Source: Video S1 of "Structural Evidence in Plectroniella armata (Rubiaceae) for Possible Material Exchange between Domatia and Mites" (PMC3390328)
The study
Domatia are small structures on the lower leaf surface, in the angles between main veins, often associated with mites. The authors examine those of this southern African shrub or small tree by stereomicroscopy of fresh leaves, and their epidermis and cuticle by light and transmission electron microscopy of sections.

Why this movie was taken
It belongs to the stereomicroscope observations of domatia and their mites. It shows the lower surface of a leaf with one domatium in the angle between the midrib and a lateral vein, and a single live tydeid mite (Naudea richinda). In this species domatia look outwardly like tiny whitish hair-tufts around the entrance of a cavity about 0.4 mm wide. The mites are cream or pale orange, the largest about 180 µm long. Single view, natural colour, no stain or fluorescent marker, no experimental treatment described. The printed bar reads "200 Pixel", not a calibrated length; frame interval and duration are not stated.

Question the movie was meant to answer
What does the mite do on the leaf surface, where does it go relative to the domatium, and what is present around the domatium?

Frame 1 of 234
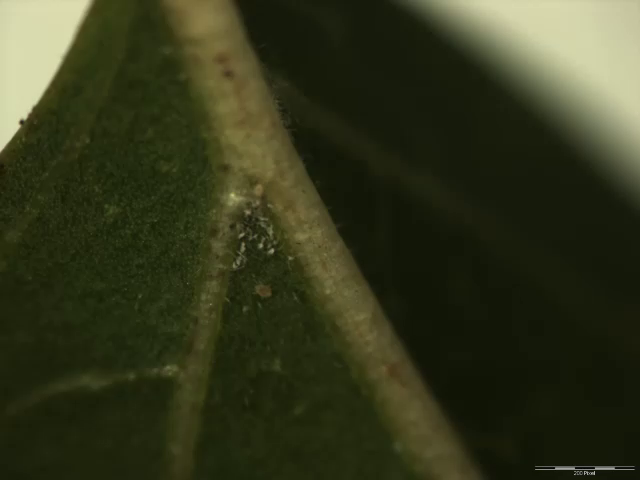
The leaf offers small arthropods a ready-made shelter: where a lateral vein leaves the midrib, the lower epidermis forms a domatium, a cavity about 0.4 mm wide whose entrance is fringed by hairs. Here the fringe shows as a loose whitish tuft wedged in the vein angle, with dark gaps that probably lead into the cavity. Thick, raised veins wall it on two sides, while the side facing the blade lies open, a likely approach for a walking mite.

In other plants, domatia give mites humid refuge from drying and predators, and a place to moult and lay eggs. Tydeids there often graze fungi or take pollen and tiny prey, so the leaf may gain cleaning in return. Whether that exchange operates here is not shown; the movie can test only how the mite moves and whether it uses the domatium.

At the start, a pale orange body rests on the blade just outside the tuft. Its colour, and its size relative to the tuft, fit *Naudea richinda*, but a still frame cannot separate a live mite from a shed skin or debris. A smaller pale orange spot sits at the vein junction, and a dark speck of unknown nature at the leaf margin. Movement will have to identify the animal.

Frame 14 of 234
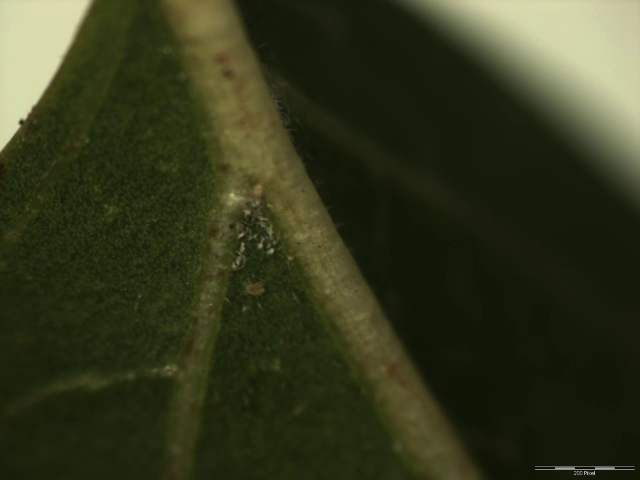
The pale orange body just outside the hair tuft is a live, walking mite, and this rules out the shed skin or debris left open earlier. It shifts by roughly half a body length toward the lateral vein while the veins and tuft hold their places, so the leaf did not carry it. It barely moves at first, then creeps, and its legs come into view as fine pale processes that travel with the body; those at the leading end point toward the lateral vein, so the head probably faces that way.

The mite is moving across the open side of the domatium, keeping nearly the same distance from the hairs rather than heading in. A slow walk like this would fit a tydeid searching the surface with its front legs and mouthparts, but the mouthparts and any feeding cannot be resolved, so foraging is a guess. It could equally be following the edge of the shelter by touch.

The smaller pale orange spot at the vein junction stays put; it could be a resting mite, an egg, a cast skin or plant tissue.

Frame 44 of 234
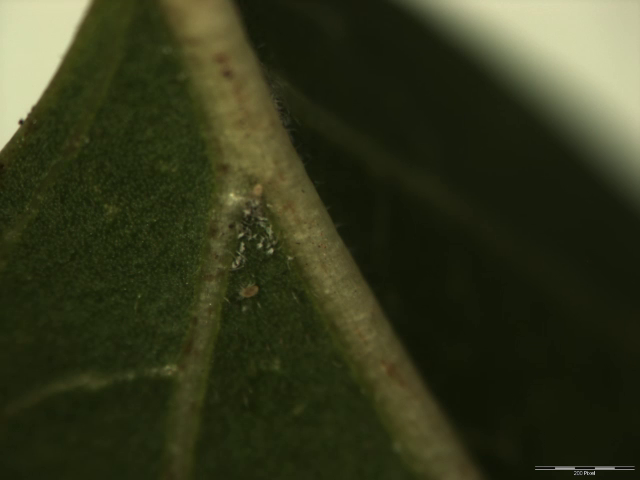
The mite has swapped steady walking for slow, local movement: it pivots on the blade just outside the domatium and gains only about a third of a body length toward the lateral vein. After a brief hold it creeps and turns together, its head end, which led the earlier walk, dipping away from the hairs until the long axis lies about 40 degrees off the tuft's open edge. Late in the interval it swings roughly half of that turn back, almost on the spot. It neither enters the hairs nor clearly leaves them.

Slow progress with turning to and fro would fit a mite probing one patch, and many small arthropods search this way where they meet food. Feeding itself is not visible, so a pause to sense the surface or groom is equally possible. The fine pale lines beside the body are legs, because they move with it and change their spread while the short leaf hairs nearby stay fixed.

The pale orange spot at the vein junction has still not moved, which makes an active second mite less likely but does not exclude a resting one.

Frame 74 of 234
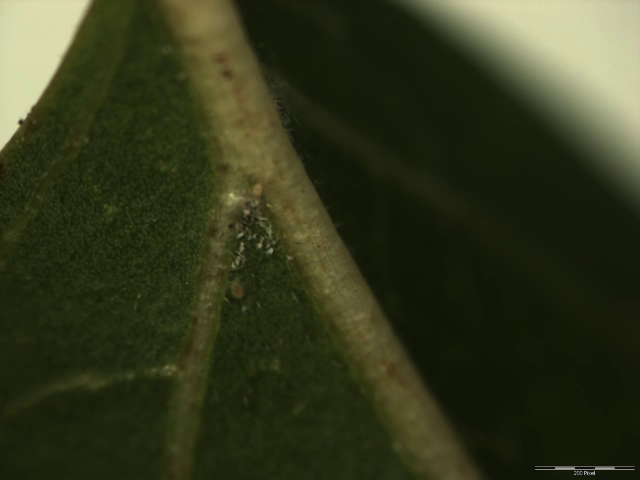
The mite keeps working the same small patch, then turns its head end through a wide arc to face the domatium, about two-thirds of a body length nearer to the lateral vein. For nearly the first half of the interval it hardly advances: the head, marked by the forward-reaching legs, first dips further out toward the blade, then starts back. The head swings across the vein angle to point at the vein as the mite creeps that way, and at the end it turns quickly upright along the vein, toward the nearest hairs of the tuft.

Repeated reorientation with little net travel strengthens the reading of local probing, by touch or chemical cues, over simple transit. The raised vein may now be acting as a guide: many small mites follow edges and veins, and this one would lead to the domatium. That is a guess, since the turn could equally answer a cue from the tuft. The front of the body is still about half a body length short of the hairs, with the front legs reaching across much of that gap.

The spot at the vein junction remains still.

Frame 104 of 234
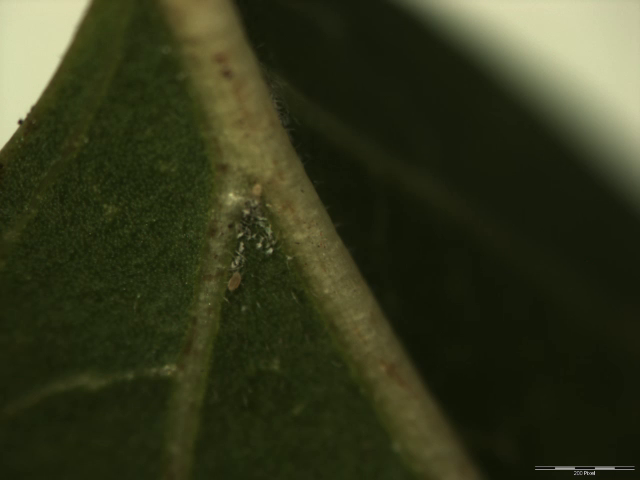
The mite now closes on the domatium, advancing about half a body length head first to the outermost hairs on the lateral-vein side of the tuft, then stopping there. Nearly all of this travel comes early in the interval; afterwards it makes only slight shifts, its body steep beside the vein and then leaning a little across the angle. Its front legs reach forward until they overlap the lowest hair, with the head at or almost touching it.

This is the first clear approach, and its path beside the vein fits the guess that the vein edge guides the mite, though a cue from the tuft could do the same. Stopping at the fringe lets the front legs reach the hairs, where they could test for fungi, other food or a way in. Overlap in this top view does not prove touch, and feeding is not resolved. The body is still outside, so shelter use remains unproven.

The spot at the vein junction stays still.

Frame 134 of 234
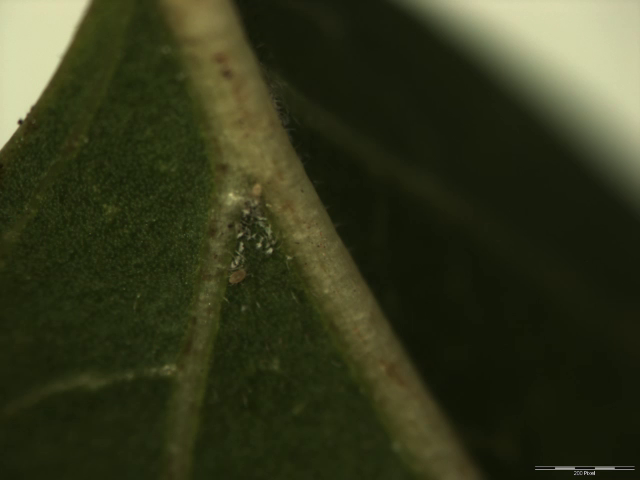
The mite stays at the domatium's fringe but does not go in: it pivots beneath the outermost hairs on the lateral-vein side. Its head swings away from the vein toward the midrib side, taking the long axis from steep to within about 30 degrees of the tuft's open edge by a little past mid-interval. It then eases back slightly and holds an oblique pose with small shifts. The net gain is only about a third of a body length, bringing its flank right up against the lowest hairs.

The mite has thus turned from facing the hairs to facing obliquely across the entrance, with its front legs spread ahead at the edge of the tuft. Turning on the spot against the hairs would fit touch-guided searching or grazing on material caught there, but the mouthparts remain unresolved, so resting or grooming is also possible. The turn also weakens the idea that it was heading straight for the cavity.

The spot at the vein junction still does not move.

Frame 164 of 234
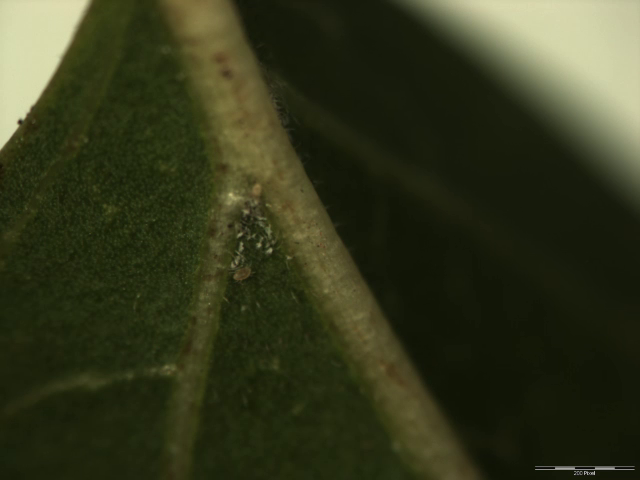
The mite edges along the mouth of the domatium rather than into it, creeping about a third of a body length away from the lateral vein, toward the midrib, with its flank still close to the lowest hairs. The shift comes mainly in the first half of the interval, as the body swings from oblique to nearly crosswise. After that the mite almost stops, tilting its head slightly back toward the hairs, its whole outline still exposed outside the tuft.

It moves head first, with one front leg reaching up past the outermost hairs and another forward over the blade, so it is sampling both surfaces or simply bracing on them. Leaving the vein while staying beside the hairs suggests that the fringe now holds or guides it more than the vein edge does. Short advances with pauses would fit grazing or touch-guided searching along the hairs, but resting between steps is equally possible, since the mouthparts cannot be followed.

The spot at the vein junction remains still.

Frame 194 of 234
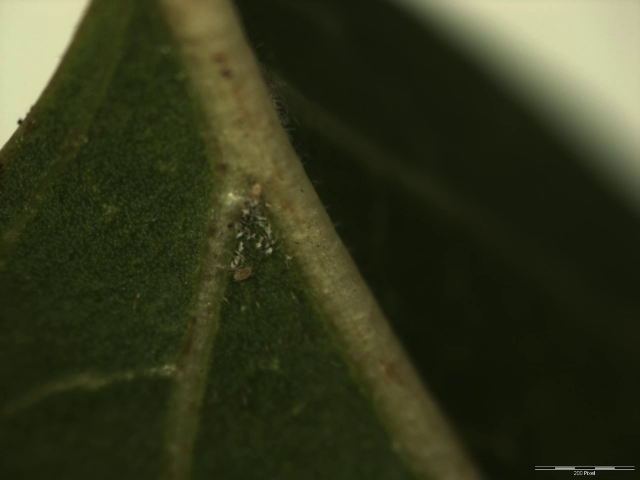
The mite halts at the mouth of the domatium, but its front legs stay active. Its body remains beside the lowest hairs on the lateral-vein side, at a shallow tilt across the vein angle, with no net advance toward the midrib. Meanwhile the front legs extend past the outermost hairs, draw in around the middle of the interval and reach out again near its end. This prolongs the halt that began in the last interval, making it the mite's longest pause so far.

Moving legs on a stationary body argue against simple rest and fit a mite that is feeling the hairs, handling something caught there or grooming; the mouthparts are too small to decide. In other mites, touch against a surface can hold an animal in place, and still, humid air near leaf hairs may slow its drying; neither is tested here. The whole body remains outside, so the movie shows use of the domatium's edge, not its cavity.

The spot at the vein junction also remains still.

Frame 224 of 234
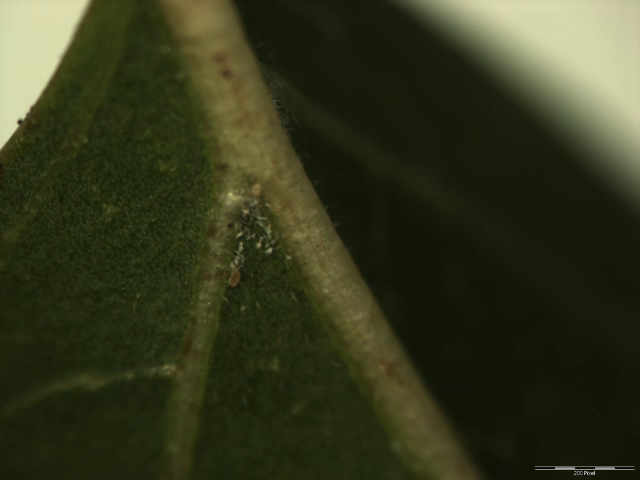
The mite ends its long halt by backing away along its own axis and then turning to face the hairs again, still outside the domatium. In about the first half of the interval it stays at the lowest hairs, though it briefly swings fully crosswise with legs spread wide and tilts back. It then steps backward about half a body length toward the lateral vein, its head still pointing to the midrib side. As the retreat ends, it pivots quickly until its body lies steeply along the vein, and it largely keeps that pose.

The backing shows that the mite was not simply passing along the fringe. It gives up its forward position, re-aims its head from the midrib side up toward the tuft and ends close to where it stood on its first approach. Back up, turn and face the same hairs again fits repeated local searching or grazing and weakens prolonged rest; a hair blocking its way could also have made it reverse. What holds it here, whether food, touch or shelter, cannot be told, because feeding is not resolved and its body has not entered the cavity.

The spot at the vein junction remains still.

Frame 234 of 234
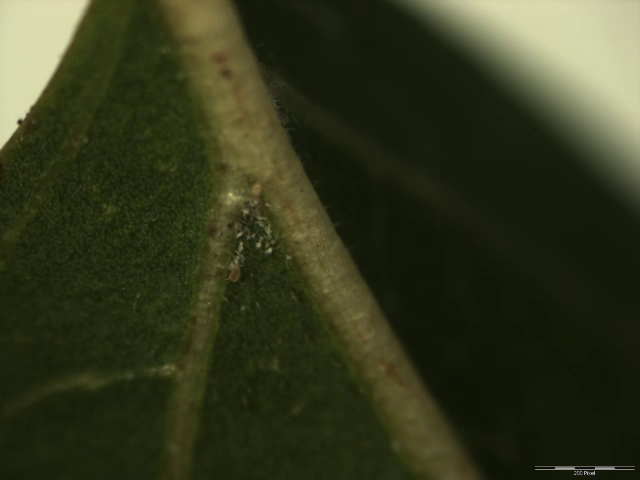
The mite nudges toward the domatium's hairs as the movie ends, advancing about a quarter of a body length along its own axis, up the lateral-vein side. It holds its steep pose at first and creeps mainly late in the interval, until its head and front legs meet or slip just under the lowest hairs while most of the body stays exposed. A hind leg stretched onto the vein beside it suggests that it braces or pushes off there.

Across the movie, the mite goes from the open blade to the fringe, turns, pauses with its front legs moving, backs off and returns to the same corner. That pattern fits local searching or grazing around the lowest hairs, guided by touch or by food; feeding is never resolved, so the benefit to the leaf remains untested here. This last step could begin an entry, but the movie stops before showing use of the cavity.

The spot at the vein junction never moved, so it remains unidentified.

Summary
The leaf forms a domatium where a lateral vein leaves the midrib: raised veins wall two sides, and a hair tuft fringes the probable cavity mouth. In other plants such structures shelter mites and their eggs from drying and predators, and mites may clean the leaf in return (PMC12015209). Here one tydeid mite works the open side. No real times are given, so I use frame numbers.

The mite starts on the blade outside the tuft (frame 1) and creeps toward the lateral vein (1–14). It lingers over one small patch, swinging its head out toward the blade and then round to the tuft (14–74), and closes head first on the outermost hairs beside that vein (74–104). There it turns toward the midrib (by 134), edges that way (by 164) and halts while its front legs keep moving (to 194). It then backs up about half a body length and turns to face the hairs again (by 224), and nudges its head to or just under the lowest hairs (234). Net travel is about two body lengths, along a path of about four. This slow movement with repeated turning fits local searching or grazing, but feeding is never resolved.

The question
The movie answers partly. It clearly shows that the mite walks slowly, turns often, pauses and once reverses, moving from the open blade to the domatium's fringe (frames 1, 44, 134). It then stays at the hairs near the lateral vein (134, 194, 234). It does not show entry: most of the body is still outside at the end. Legs can be seen but mouthparts cannot, so feeding and grooming cannot be separated; simple rest is unlikely while the front legs move. One mite without a comparison site cannot show preference.

Around the domatium are the hair tuft, raised veins, sparse short hairs on the blade, dark specks of unknown nature and a motionless pale body at the vein junction (all frames). No second moving mite is evident.

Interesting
1. The mite keeps to one corner, where the tuft meets the lateral vein, and backs up to face it again after straying only about half a body length (104, 134, 194, 224, 234). Food caught there could hold it, as leaf hairs can trap pollen and spores for mites (PMC8307218), or touch from vein and hairs together. The return is clear; the cause is a guess. Test: track many mites after cleaning that corner, adding spores or trimming hairs.

2. A motionless body coloured like the mite, roughly two-thirds of its length and without visible legs, sits at the vein junction throughout. It could be an egg, a moulting or resting mite, a cast skin or plant tissue; a reproductive role is very uncertain. Test: image it at higher magnification, follow it for days, then mount it.

3. A second hair patch lies across the midrib, near the base of another lateral vein. It is probably another domatium, so mites might move between neighbouring shelters. I am fairly confident of the hairs, less of a cavity, and no such movement is seen. Test: section that angle, and follow marked mites across the leaf.

